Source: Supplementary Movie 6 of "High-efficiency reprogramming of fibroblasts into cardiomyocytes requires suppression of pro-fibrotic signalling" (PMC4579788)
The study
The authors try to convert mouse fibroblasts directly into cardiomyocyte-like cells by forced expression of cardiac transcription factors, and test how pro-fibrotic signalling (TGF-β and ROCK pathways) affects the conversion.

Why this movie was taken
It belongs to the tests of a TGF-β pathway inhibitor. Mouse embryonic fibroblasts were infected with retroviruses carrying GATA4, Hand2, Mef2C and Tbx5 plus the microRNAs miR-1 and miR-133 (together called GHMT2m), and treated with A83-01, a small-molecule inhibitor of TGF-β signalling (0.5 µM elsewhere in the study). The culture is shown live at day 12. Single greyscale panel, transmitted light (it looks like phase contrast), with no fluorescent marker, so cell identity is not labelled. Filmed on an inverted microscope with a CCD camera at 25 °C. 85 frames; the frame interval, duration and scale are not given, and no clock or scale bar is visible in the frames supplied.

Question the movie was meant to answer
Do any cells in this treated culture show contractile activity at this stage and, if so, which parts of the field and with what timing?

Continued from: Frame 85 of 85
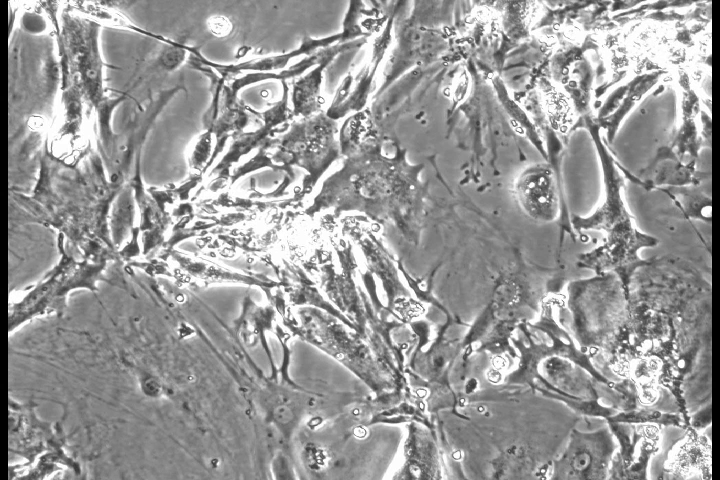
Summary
GHMT2m factors push fibroblasts toward a heart-muscle programme, while A83-01 blocks TGF-β receptor signalling that favours stress fibres and the myofibroblast state. A cell that converts functionally should shorten when calcium rises and re-lengthen as it is removed. At day 12 many cells in this mixed culture contract and relax repeatedly.

A network made of the central pile, the fan of narrow cells, a thick cell linked by a long cord, and a granule-laden group beyond the flat cells makes ten shared strokes. Most begin within one frame and relax in two or three. The vesicle-rich cell beside the pile twitches four times on a separate schedule, and a second dense pile beyond the flat cells also fires, sometimes alone. Calcium-triggered sarcomere shortening is the likeliest cause, although neither calcium nor sarcomeres are seen. Broad fibre-bearing cells do not visibly contract. The granular cell at the left node is only slightly tugged.

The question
Yes. Contractile activity is widespread and partly synchronous. Shared strokes start at about frames 6, 21, 24, 28, 46, 51, 56, 64, 68 and 74, with intervals from 3 to 18 frames. Not every group joins fully: the pile is nearly spared at 56–57 and the far group is weak at 24–25, 51 and 68. The vesicle-rich cell peaks at about frames 15, 41, 67 and 79; its smaller movement during shared strokes runs differently and is probably passive. The second dense pile moves at about frames 12, 16, 23, 28, 37, 47, 50–53, 67, 71 and 75.

The movie answers where and in what order, but not the rate, because the frame interval is unknown. It cannot show cardiac identity. It also cannot show that A83-01 caused the beating: the authors' companion movies include a beating GHMT2m culture without it at day 11. In other work, fibroblasts converted with a different factor set and a TGF-β receptor inhibitor beat from day 11, and groups later beat in unison (PMC3935923).

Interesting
First, separated cells contract within about a frame of each other. The cord-linked cell moves outward while the fan moves toward the pile, and flat cells lie still nearby, so simple pulling by the pile is unlikely to explain it. Current through gap junctions is the likeliest link; mechanical triggering or a driver outside the field remains possible. I am confident of the synchrony, less so of its cause. Calcium or voltage imaging with a gap-junction blocker, and connexin 43 staining, would test this.

Second, the vesicle-rich cell touches this network but usually twitches while it is silent. It may be poorly coupled with its own pacemaker, or respond to a different input. I am confident its timing differs. Dye transfer and calcium imaging across its borders would help, as would cutting its contacts.

Third, the pile leads the cord-linked cell by about a frame in several strokes, but at frame 56 the fan and cord-linked cell start first, and the pile scarcely moves. The pacemaker site may shift, or contraction speed may differ between cells. One-frame lags make this tentative. Faster voltage imaging at 37 °C would map the true order.

